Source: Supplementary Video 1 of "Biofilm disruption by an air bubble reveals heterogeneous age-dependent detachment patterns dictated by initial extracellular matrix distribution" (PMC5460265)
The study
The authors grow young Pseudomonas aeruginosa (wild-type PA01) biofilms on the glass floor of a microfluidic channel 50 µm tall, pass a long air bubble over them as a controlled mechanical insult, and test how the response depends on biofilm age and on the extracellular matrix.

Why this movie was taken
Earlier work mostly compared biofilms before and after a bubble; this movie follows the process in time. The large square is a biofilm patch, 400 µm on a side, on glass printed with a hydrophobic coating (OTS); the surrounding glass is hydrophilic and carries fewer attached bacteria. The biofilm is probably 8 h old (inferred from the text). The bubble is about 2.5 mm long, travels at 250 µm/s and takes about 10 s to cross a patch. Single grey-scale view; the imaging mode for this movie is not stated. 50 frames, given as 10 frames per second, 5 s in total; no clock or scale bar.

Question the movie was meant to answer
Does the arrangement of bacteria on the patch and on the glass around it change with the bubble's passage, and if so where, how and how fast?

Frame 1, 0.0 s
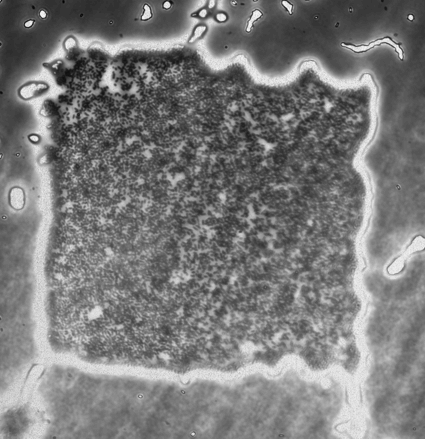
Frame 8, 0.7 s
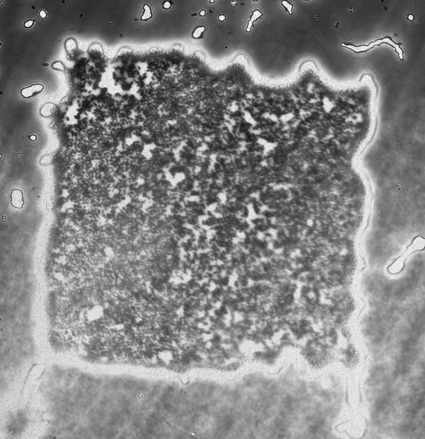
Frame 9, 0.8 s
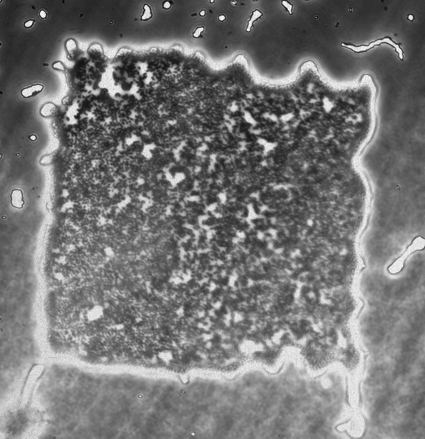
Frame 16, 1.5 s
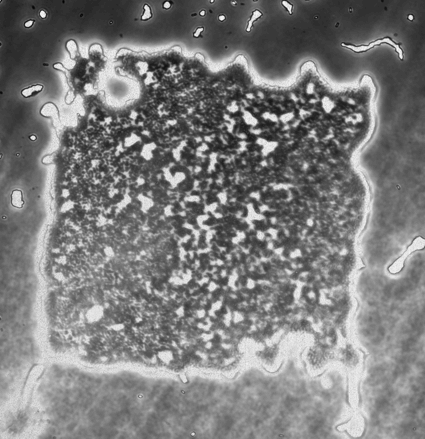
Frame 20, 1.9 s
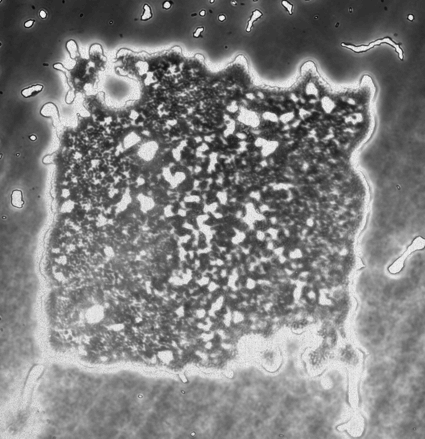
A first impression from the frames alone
Holes open with delays longer than a bubble front would need to cross the patch. Background: at 250 µm/s a front crosses 400 µm in 1.6 s, while the whole bubble takes about 10 s. Seen: openings begin at scattered sites, with no single sweeping line, and new areas still fail after 4 s. Inference: if playback is real time, the meniscus passing overhead does not itself set the moment of failure. A slower step beneath the bubble, such as film drainage, evaporation or gradual loss of adhesion, probably does. The insult would then scale with how long the bubble stays overhead, not only with its front force.

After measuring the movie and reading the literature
Biofilm holes open one by one, after delays
In one patch of young bacterial film under an air bubble, holes tear open at scattered places over several seconds rather than in one sweep, which fits the slow loss of a thin water layer, the explanation the authors already give.

What could not be tested comes first. There is one movie of one patch, neither bubble end is in view, and bubble length, humidity and film thickness were not varied or measured. The movie can show when places fail relative to one another, not how long after the front, nor why.

A long air bubble does not strip this young Pseudomonas film in a single pass. In the first frame the surrounding glass already looks dewetted, while the patch carries a continuous cell layer with small pale gaps. Gaps then widen, gain sharp dark edges, push cells into bright ridges and stop. New ones still start in the last half second.

The reader's observation holds. Across 144 tiles, peak change runs from 1.3 to 4.7 s, and 37 tiles peak at or after 4 s. The best 250 um/s front in any direction misses 86 of 144 tiles by over half a second and 47 by over one second; 88 of 264 neighbouring pairs differ by more than a second. The same code recovers an artificial front at 252 um/s. A second timing measure gives a weaker result: 2.1 s spread in the interior and only 9 of 90 interior tiles more than a second off. Scatter is therefore real, its size depends on the measure, and failures are regionally clustered.

That the passing meniscus does not set each moment of failure is supported for this patch. The source paper already names the slow process: rupture of a residual film at discrete locations, thinned by evaporation in about 2 s, well within the ~10 s passage, with opening over about 5 s. Its Figure 3 uses crops of this patch. The pixels cannot separate evaporation from drainage.

That damage scales with residence time is only a prediction, and it should level off once the film is dry. A later correspondence describes film rupture and dry gaps under static bubbles, so a moving front is not required, but it gives no dose with time.

Playback is probably real time: 10 fps is stated and three of four figure panels fit frames ten apart by eye; the fourth does not.

What is left as new is small. Interior tiles with coarser gaps at the start fail earlier (Spearman about -0.45), beyond all 359 spatially shifted maps. It needs other patches. The finding is real, but its main explanation is already in print in the source.

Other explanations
Capillary drainage into rim and ridges as main driver: for, bright rim and ridges exist and the images would look the same; against, the paper's evaporation estimate suffices; about 15%. Needed test, not possible here: vary humidity.
Gradual loss of cell adhesion as the clock: for, matrix sets where ridges stay; against, it does not by itself predict dark-edged expanding dry holes; about 5%.
Passing meniscus sets the moment of failure: against, 86 of 144 tiles miss the best front by over 0.5 s and the control recovers such a front; about 3%. A front that passed before frame 1 and started the clock is compatible with the best explanation.
Altered playback (separate from the above): against, supplement states 10 fps, 5 s, and Fig. 3b panels 1, 2 and 3 s match about frames 25, 35 and 45 by eye. For, 1 of 4 panels does not fit: '4 s' resembles frames 49-50, not the extrapolated 55, and acquisition was 50 fps. About 5%.
Brightness-step artefact: result survives their removal.

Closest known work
PMC5460265 (source, opened), the nearest: same movie and mechanism. Left as new: patch-wide timing of one patch and its moderate link to starting gaps; the residence-time idea is only implicit there.
PMC6428822 (Greener 2019 correspondence, opened): liquid pools from film rupture and bacteria-free dry gaps under static bubbles, so a moving front is not required. Differs: end-state images, no dwell-time dose; it also asks whether the skeleton pre-existed. It cites Asayesh et al. 2017, not found in the open set, so unread.
PMC6394745 (thin-film rupture theory; title and opening only, not opened): background.

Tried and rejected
Bright-blob hole counting: levels off at 50-65 because opened holes turn grey and early gaps count as holes; kept only as a map. One gain factor per step: residual offsets, so intensity trends not used. Shrinking droplets as proof of evaporation: confounded. Edge-first failure: rho 0.07 overall, -0.23 interior. Mean tile brightness as predictor of timing: none (rho 0.04). Ordinary P values for the gap link: inflated by clustering, replaced by spatial shifts. Searches for dwell-time studies found none in the open set, weak evidence of absence.

